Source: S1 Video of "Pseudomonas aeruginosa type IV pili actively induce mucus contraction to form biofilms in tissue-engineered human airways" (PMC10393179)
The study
The authors grow primary human bronchial epithelial cells on the inner wall of a tubular collagen/Matrigel scaffold held in an elastomeric chip. Medium is removed from the lumen so that the cells differentiate at an air-liquid interface. They call this model an AirGel, check how well it resembles a human airway, and then use it to film bacterial infection at high resolution.

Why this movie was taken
It is part of the basic description of the model's mucociliary function, in a differentiated AirGel; the caption mentions no bacteria. It is a single greyscale panel that looks like transmitted light, although the caption does not state the imaging mode, and no fluorescent marker is named. The epithelial surface is curved, so parts of the field may lie at different heights. The caption says the recording is in real time; it has 122 frames, but the frame interval is not stated. There is no printed clock or scale bar.

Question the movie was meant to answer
What ciliary activity, if any, is there in the differentiated tissue, and where in the field and with what pattern over time?

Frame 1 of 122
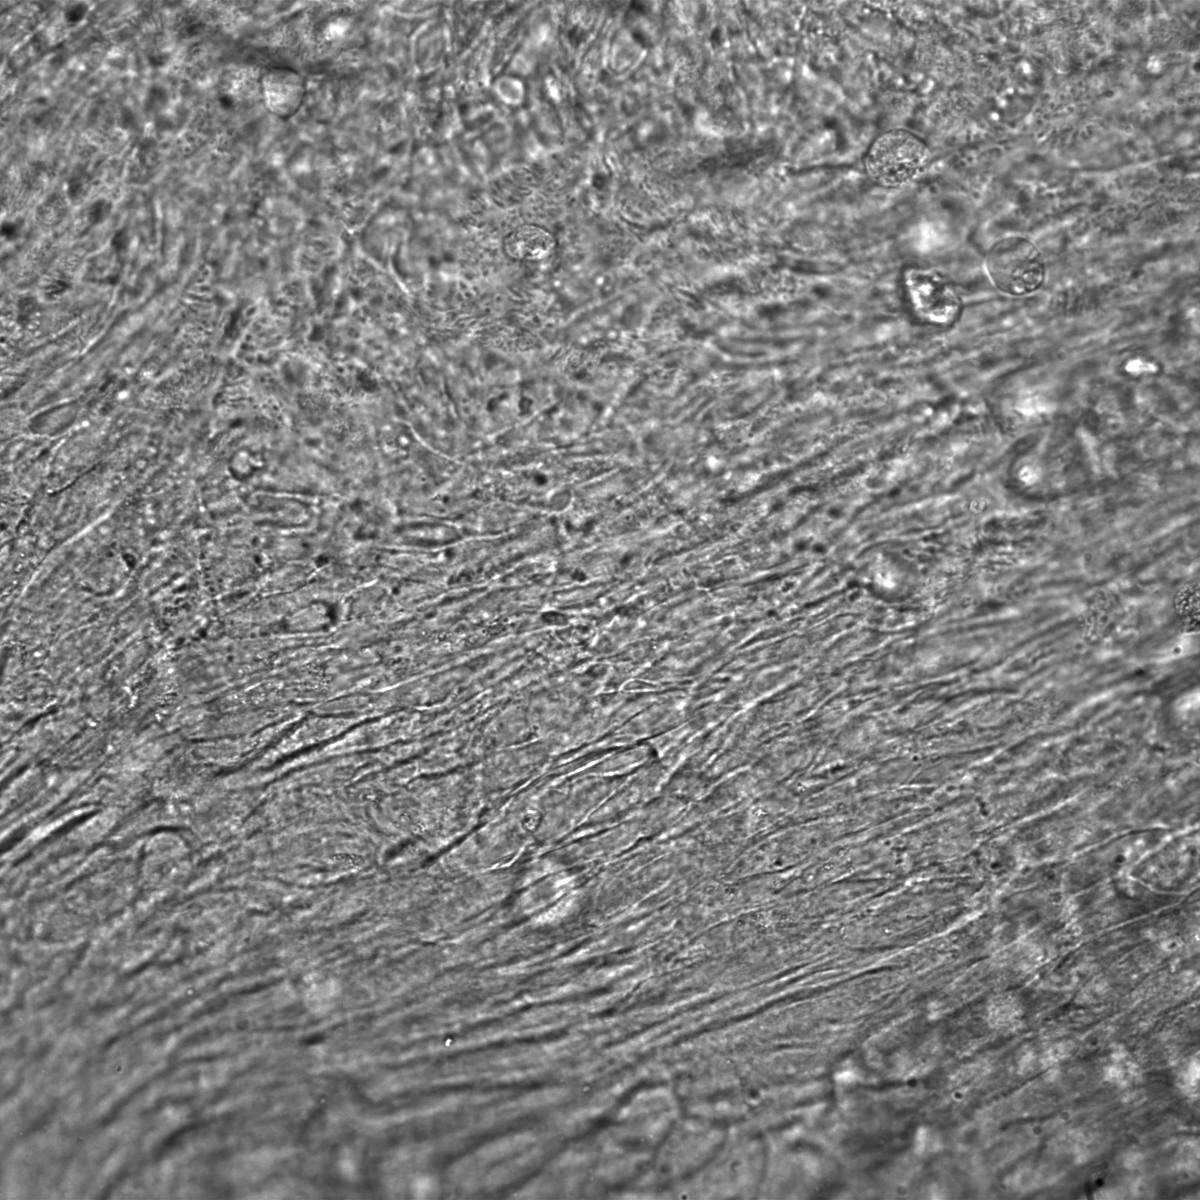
The tissue is a human bronchial epithelium that has grown over the inner wall of a collagen/Matrigel tube and differentiated against air. In such epithelia, basal cells maintain the layer, secretory and goblet cells release mucins, and multiciliated cells each carry a few hundred motile cilia. Axonemal dynein slides the microtubule doublets of each cilium to drive a power stroke and a recovery stroke, typically around 10 times a second in human airway. Neighbouring cilia couple through the fluid, and aligned cells together carry mucus along the lumen. The recording asks whether cilia beat here, which cells carry them, and whether activity is steady or intermittent.

In this unlabelled view, the upper part of the tissue holds patches of fine, dark stippling and short striations about the size of a cell apex, which are probably ciliary tufts. Through the middle and lower tissue run long, roughly parallel ridges; these could be stretched cells, folds of the soft gel or mucus strands, and one still cannot separate them. A few rounded, granular bodies are probably shed or extruded cells on the surface. The wall curves, so blurred regions may simply lie out of focus and cannot be called unciliated. Beating itself cannot be judged until frames are compared.

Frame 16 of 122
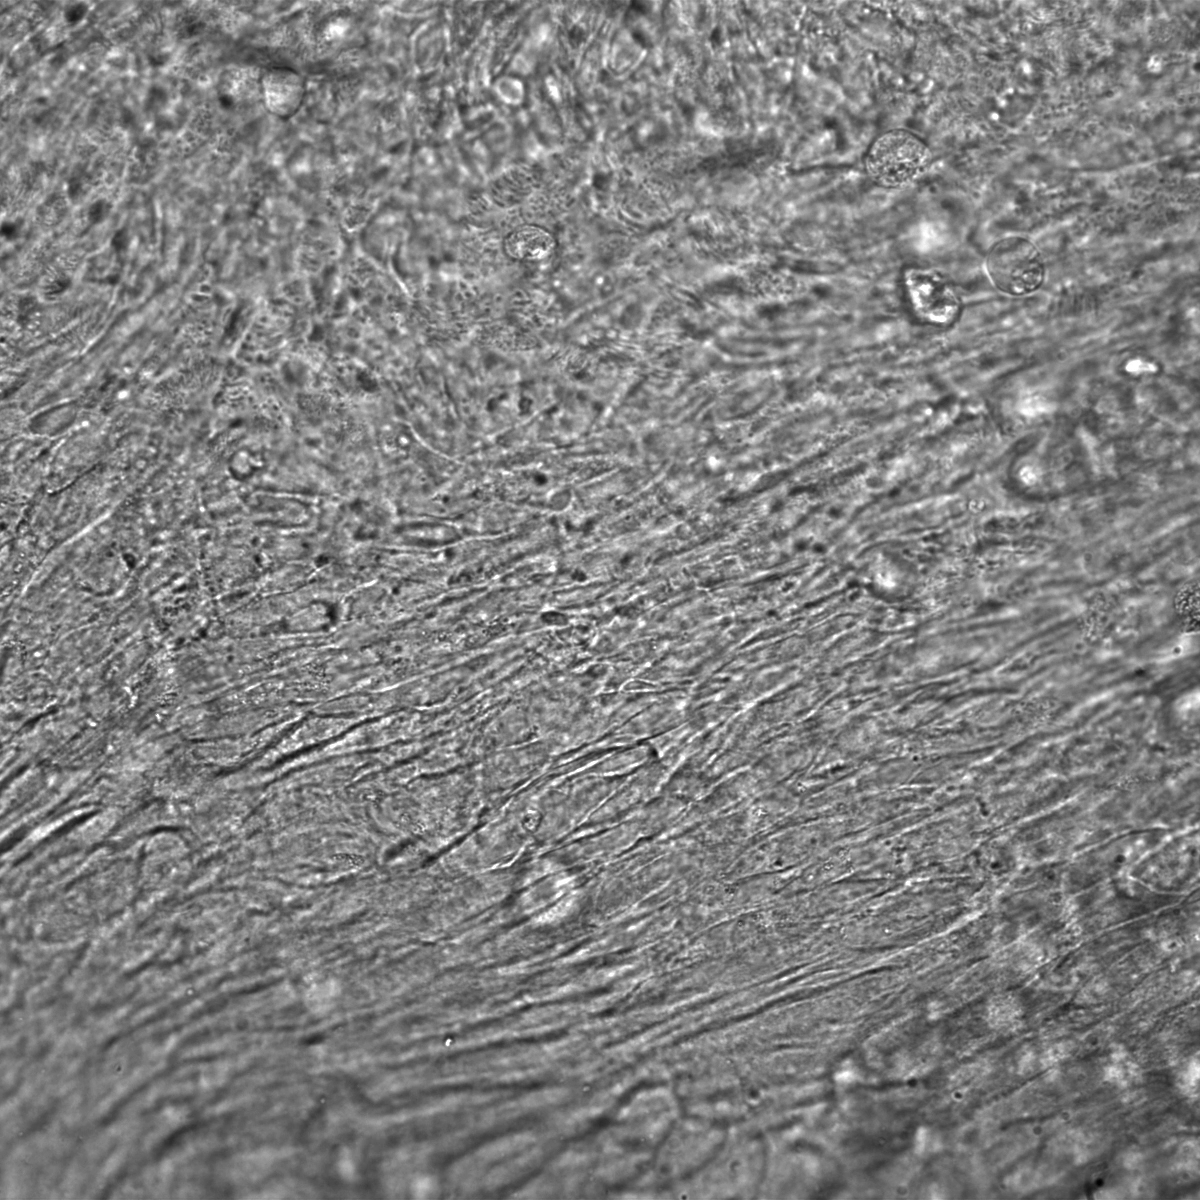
Multiciliated cells are beating across this epithelium, in the ridged lower tissue as well as in the upper tissue. From frame to frame their stippling and short striations shift and come back to the same arrangement about every five frames, so roughly three beats pass by frame 16. A repeating return of this kind is what dynein-driven strokes produce; drift, refocusing or random flicker would not return on schedule, and the cell borders and ridges stay in place.

The beat differs from cell to cell. The row of striations beside the clear round body in the upper right repeats about every four frames. Three narrow, weaker strips among the ridges on the lower left repeat about every five, six and four frames. The interval in seconds is not given, so these are relative rates only.

The rounded bodies do not travel, but they are not idle. The granular body in the upper middle rocks slightly, and a small round granule beside the right-hand ciliated cells swings to and fro in a five-frame rhythm. Cilia are evidently pushing on them while something, probably mucus or attachment to the surface, holds them.

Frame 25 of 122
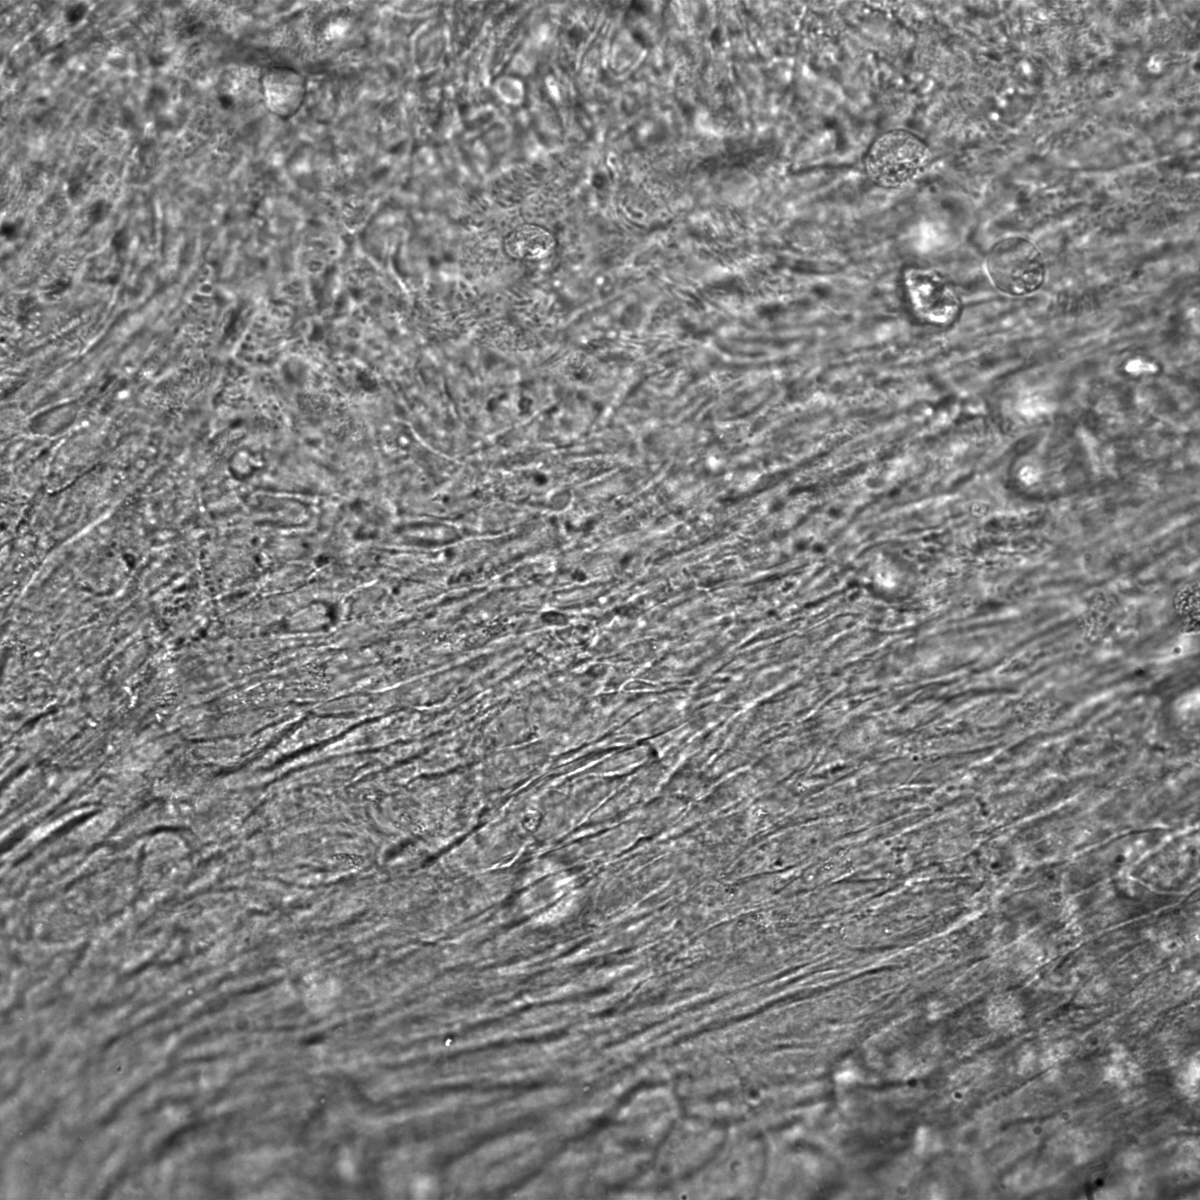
The same cells keep beating at their own rates, with most completing nearly two strokes between frames 16 and 25. Beside the clear round body in the upper right tissue, the cilia remain visible as a row of bars throughout; the bars change position and slant from frame to frame but never dissolve, and they repeat faster than most cells, about every four frames. A cell at the far left edge has come back close to its frame 16 posture by frame 25, as it would after two whole beats. Comparing two distant frames alone can therefore make an active cell look still.

The narrow ciliated strips among the lower left ridges also continue, each on its own period, while the curved lines near the dark fold beside them stay unchanged and are probably static wrinkles. The small granule by the right-hand cilia swings on schedule and the rounded bodies stay where they are, so the strokes still produce no net transport of these bodies.

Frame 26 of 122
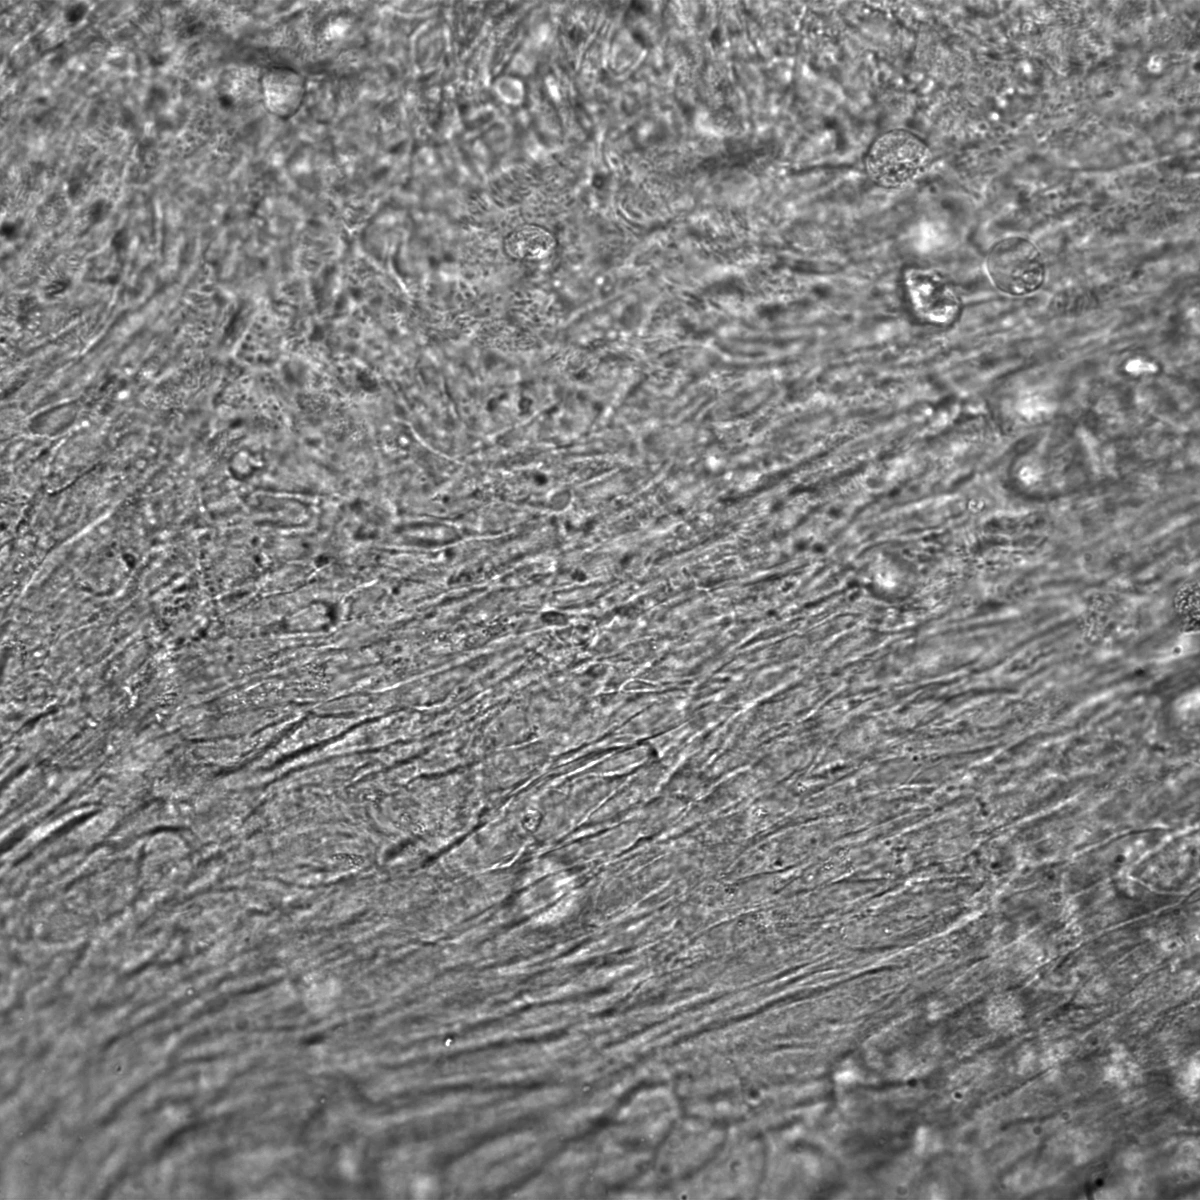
This single step is only about a fifth of a typical beat, so cilia move part of a stroke while the epithelium beneath them holds still. The row beside the clear round body is present in both frames, with its bars displaced rather than lost or restored. The far left cell changes strongly, having looked almost unchanged over the previous nine frames, which confirms that its cilia were active all along. The small granule beside the right-hand cilia jumps through most of its swing in this one step, so the cilia under or beside it are probably in a fast part of their stroke.

The ciliated strips among the lower left ridges change two to three times as much as the still surface next to them. The granular patch and curved lines near the dark fold barely change and give no evidence of cilia. The movie's compression refreshes the whole picture at this step, so a slight change in crispness alone carries no biology. No body is carried along.

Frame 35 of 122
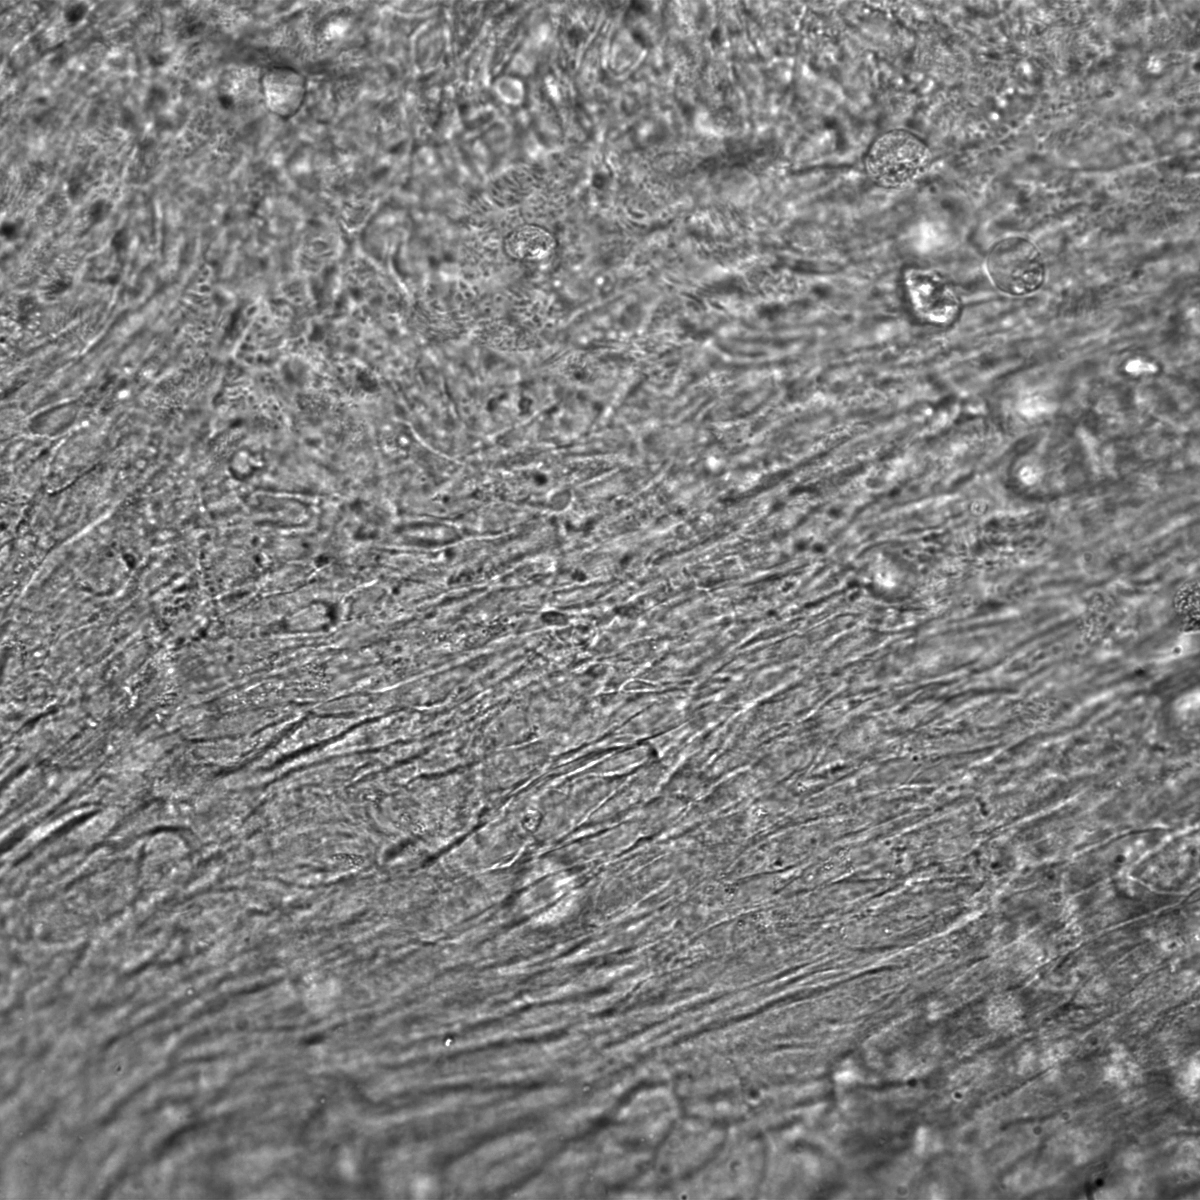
Multiciliated cells carry on beating, each at its own pace, and most complete close to two strokes in these nine frames. The far left cell again returns near its starting posture after about two whole beats, while the faster row beside the clear round body passes through more than two and keeps its bars visible at the end. Different rates, rather than fading in one cell and sharpening in another, explain why patches are caught at different postures. Cells with different beat rates cannot hold a fixed phase for long, although cilia on one cell may still be coordinated.

The strips among the lower left ridges repeat their motion about every five, six and four frames, as before, so multiciliated cells do lie among the ridges. The curved lines near the dark fold stay still between them. The granule beside the right-hand cilia makes two more swings and ends where it was, and the rounded bodies show no net movement.

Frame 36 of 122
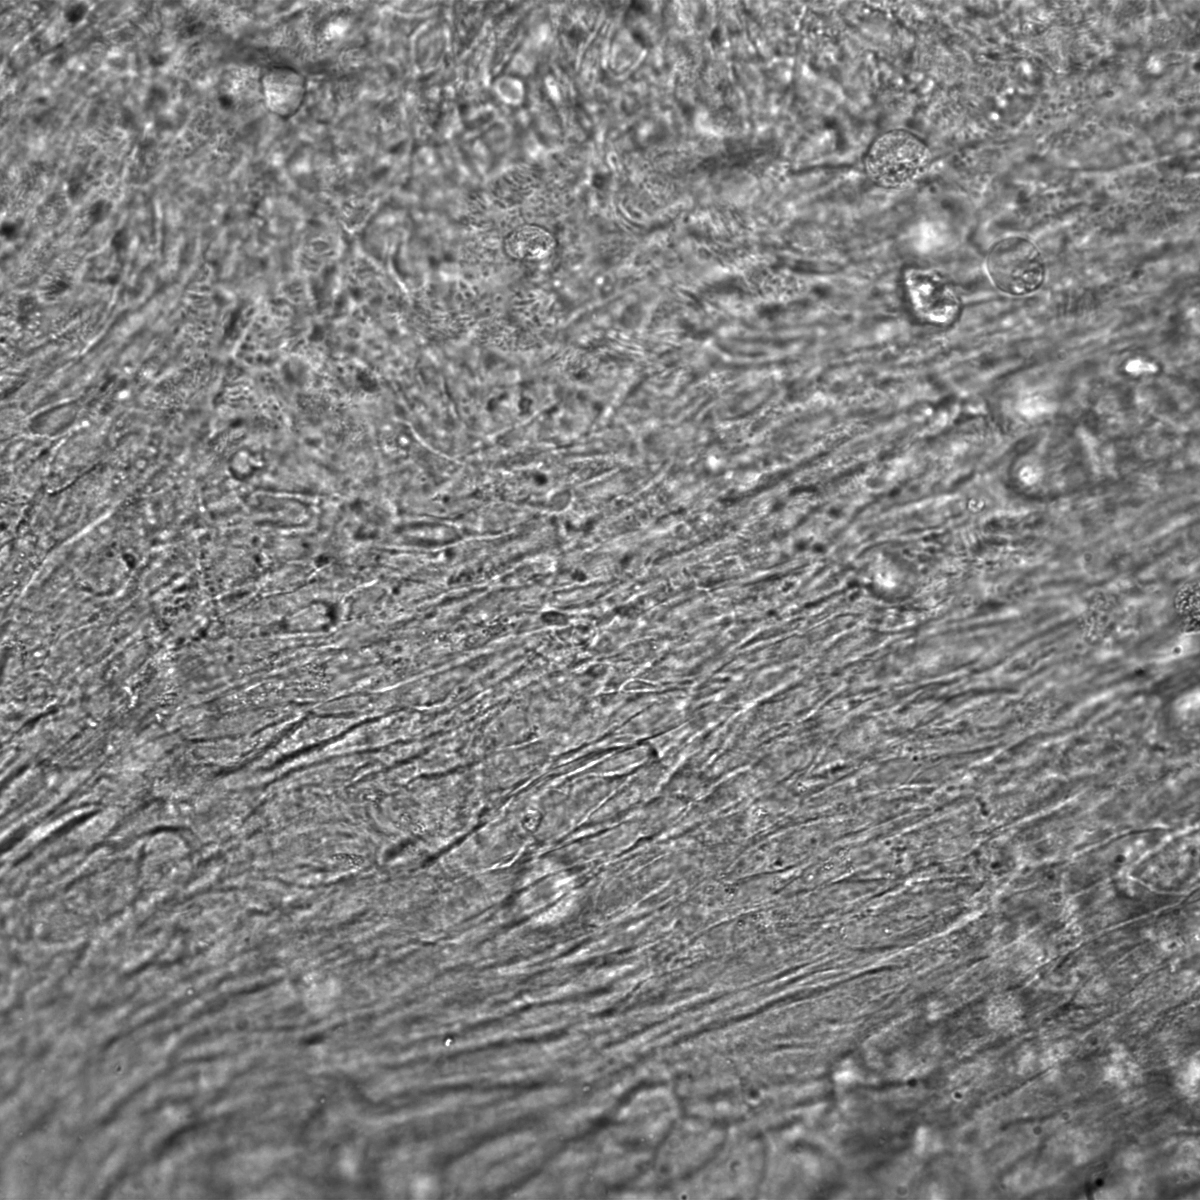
Ciliary beating continues in place, caught here over about a fifth of a stroke. The far left cell makes one of its largest single-frame changes, and the striations right of the midline and above the granular body in the upper middle also shift. The row beside the clear round body stays visible, with its bars moved only a little.

Among the ridged cells on the left, the ciliated strips change about two to three times as much as the unciliated surface and ridges beside them, consistent with the beating already seen there; local bending of cilia explains this better than gel drift or refocusing. The granular patch and curved lines by the dark fold do not join in. The small granule beside the right-hand cilia swings back through more than half of its range, while the larger rounded bodies stay in place. Force from the cilia thus reaches surface objects, but one step shows no transport.

